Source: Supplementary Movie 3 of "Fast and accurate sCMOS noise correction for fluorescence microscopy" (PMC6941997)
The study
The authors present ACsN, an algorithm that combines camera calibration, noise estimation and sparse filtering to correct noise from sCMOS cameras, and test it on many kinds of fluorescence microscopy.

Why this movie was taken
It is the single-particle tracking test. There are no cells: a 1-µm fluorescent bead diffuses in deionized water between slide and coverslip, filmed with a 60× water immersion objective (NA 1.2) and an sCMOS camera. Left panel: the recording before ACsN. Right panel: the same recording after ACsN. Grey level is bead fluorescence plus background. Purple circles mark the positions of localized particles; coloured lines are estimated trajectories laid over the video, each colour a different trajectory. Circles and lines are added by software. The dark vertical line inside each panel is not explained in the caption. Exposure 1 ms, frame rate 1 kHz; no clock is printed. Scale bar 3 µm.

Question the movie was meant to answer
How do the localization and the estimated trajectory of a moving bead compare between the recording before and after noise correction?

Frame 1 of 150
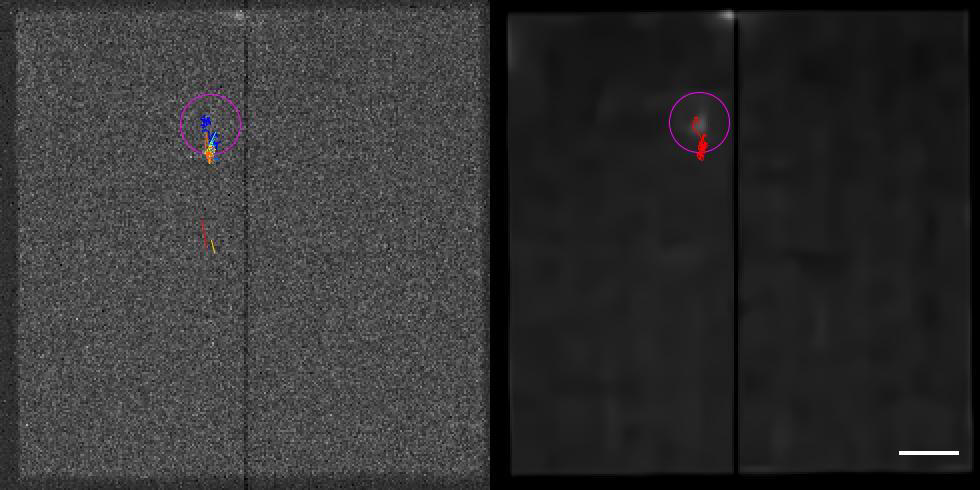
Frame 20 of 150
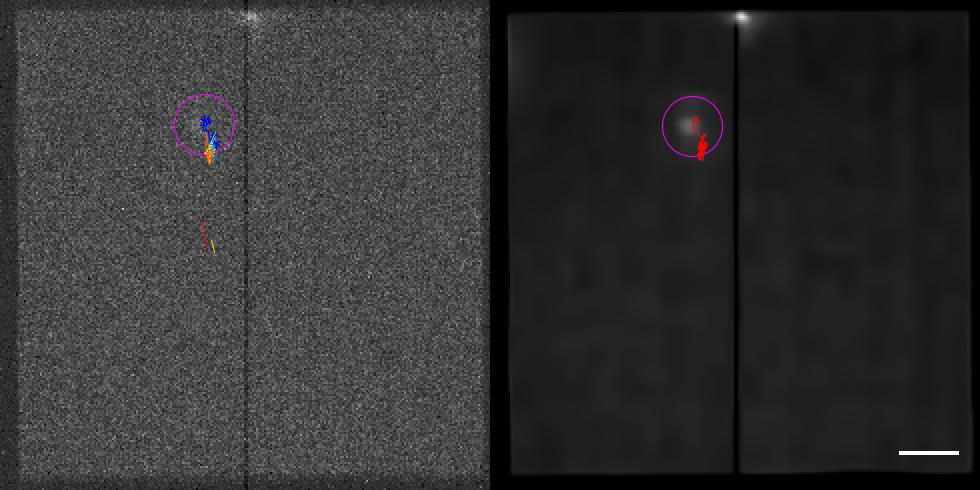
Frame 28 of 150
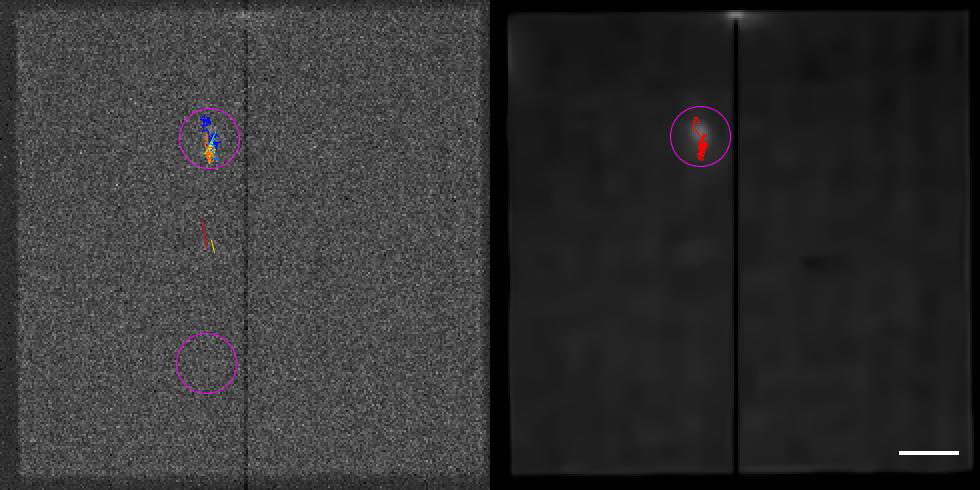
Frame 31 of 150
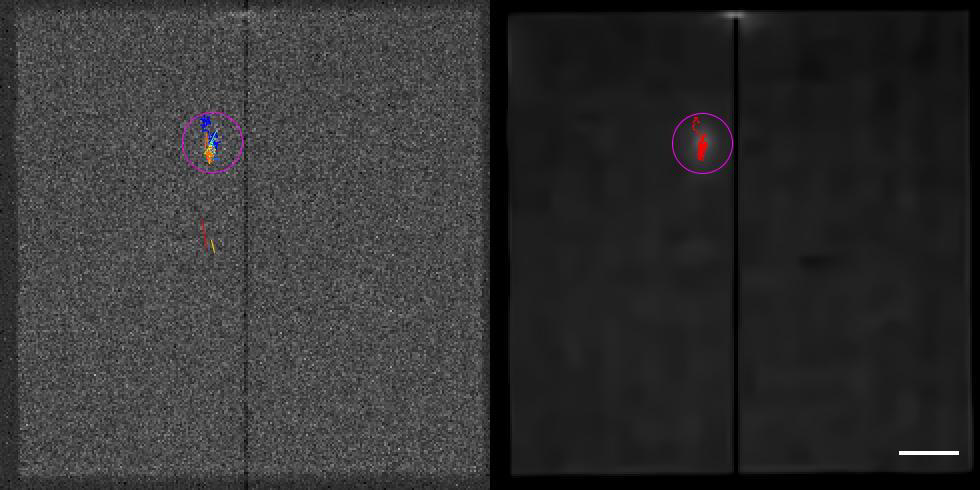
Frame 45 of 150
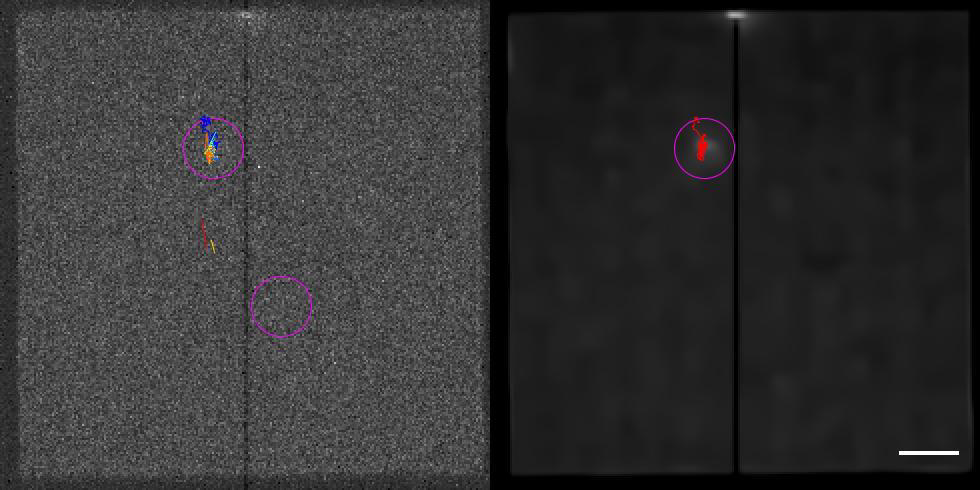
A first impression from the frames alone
The dark line probably pulls localizations into fixed columns, so the bead's narrow track may be a detection artefact that correction keeps. Seen: of the 20 false detections counted in the earlier notes, 19 fall in two narrow columns flanking the line. The bead's marks stay in one of these columns, while its glow strays farther sideways than the marks (line side at frames 39, 43, 60 and 64; far side at frames 20 and 22). The corrected track is about 2 µm long but much narrower. The summary reports that re-estimating the position with the line filled in roughly doubles the sideways spread and makes motion nearly equal along both axes. Established: a blob filter as wide as the marks responds positively beside a dark line. Inference: noise there passes threshold first and the bead's centre is pulled toward the column. A smooth corrected track would then look precise but be biased along one axis, which matters for any diffusion coefficient taken from it.

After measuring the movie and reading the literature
Dark seam squeezes a tracked bead's path sideways
In one test movie of one bead, a dark line in the picture goes with two columns of false particle marks and, in re-analysis with artificial beads, hides about a fifth to a third of the sideways movement beside it even after noise correction.

First, what could not be tested. The authors' tracker, settings and unprocessed recording are not available, and no second movie tracks a bead beside such a line. Everything here concerns one bead in one movie, re-analysed with my own spot filter.

The question was whether the dark line, rather than the bead alone, shapes the track. Seen: of 20 circles in the raw panel that are not on the bead, 19 lie within 10 px of two ridges predicted for a spot filter of the circles' size beside that line. With the line filled in, the ridges vanish, and false peaks fall from 30 (28 in the columns) to 6 (2 in the columns). The noise bumps themselves remain, lower: the line lifts them rather than makes them.

The bead's own marks sit in the left column. In bright frames they follow about 65% of the glow's sideways motion and 92% of its vertical motion (intervals). In 50 of 52 frames where the glow strays more than 4 px sideways, the mark stays nearer the column; the vertical control is 58 of 92. Artificial beads with known positions, 149 per place in real corrected frames, recover sideways motion fully far from the line (1.00, 1.00) but only 0.69 and 0.79 in the columns; filling restores 0.93 and 1.05 and leaves vertical motion unchanged. In raw frames the columns give 0.44 and 0.57, restored to 0.95 and 0.98, though far controls are noisy (0.82, 0.81).

Against the strong claim: the track is not narrow only because of the line. After filling, spread grows 1.24-fold, not two-fold, and the path remains about twice as long as wide. Dx/Dy rises from 0.22 for the drawn marks to 0.68, but in the first 70 frames stays at 0.46 (0.26-0.78). The drawn marks are also narrower than my filter predicts with the line present, which I cannot explain. Strong border responses carry no circles, so some filtering by the authors is likely.

Untested: that the authors' detector is of this type. It is inferred from the match to 1.3-1.5 px.

Fig. 4h plots a track of the same shape without showing the line; the passages read do not mention it. The main Supplementary Information is not available. The nearest opened paper, PMC6120949, describes position errors skewed by neighbouring structure; only this instance is new.

Movie 4, without a line, is near-isotropic but far slower; the line cannot explain the speed difference.

Conclusion: an analysis artefact that partly squeezes one track; a caution, ordinary as science.

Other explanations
(a) Real one-axis motion (flow, drift or one random path): explains part of the remaining elongation (y range about twice x after filling), but not the columns of false marks or the slope loss of artificial beads. As sole cause 0.05; as contributor about 0.6.
(b) Shared vibration: step correlation with the second bead at the top edge is 0.01 in y and -0.13 in x over all frames (-0.03 and -0.25 in frames 1-70). That bead is clipped, so the test is weak. 0.03.
(c) Column noise of the camera: ridges are where the filter predicts and vanish on filling. 0.02.
(d) Overlay biasing my glow fit: recovery control slope 0.99; artificial-bead tests placed elsewhere do not use that fit. 0.03.
(e) General shrinkage by a wide filter: ACsN slopes far from the line are 1.00 and 1.00 in x. In raw frames this is not excluded by the far controls alone (0.82, 0.81), but filling restores 0.95 and 0.98 in the columns. 0.04.
(f) A different tracker or setting adding its own bias: the extra narrowness of the drawn marks leaves this open as a contributor, about 0.3.
Loose end against the simple account: borders and the top-edge bead give much larger responses (thousands of peaks) yet carry no circles, so the authors probably cropped or filtered detections (inference).

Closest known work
PMC6120949 (opened), nearest in principle: 'structural bias', localization errors skewed toward neighbouring structures and hidden by scalar error measures. Same: image surroundings bias position in a direction. Differs: overlapping bright emitters in super-resolution imaging; no dark line, no tracking.
PMC5707392 (opened): positions biased toward pixel centres with near neighbours or noise. Same: systematic tracking bias. Differs: pixel scale.
PMC5809147, PMC8139521 (abstract openings only): other biases in particle tracking.
LoG side-lobes beside a dark line at sqrt3 x sigma are established mathematics. What is left as new is only the instance: this line, this movie, this published track.

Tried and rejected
'Filling the line doubles sideways spread': not so with the matched filter, sd 1.24-fold; x step variance doubles (0.0075 to 0.0154 µm²). 'Nearly equal along both axes': Dx/Dy 0.89 in frames 71-150 (0.48-1.96) but 0.46 in frames 1-70. Shared vibration: no support, weak test. Gaussian-fit diffusion in x: interval includes zero, unused. Filter widths 15 and 26 px: worse in both axes than 21.2. A first artificial-bead run (75 per place) gave irregular raw slopes (for example y 1.28 at x=170, x 0.64 at x=340, and 0.79 to 1.41 on filling at x=285); repeated with 149 per place and intervals. A check gave no output and was rerun.

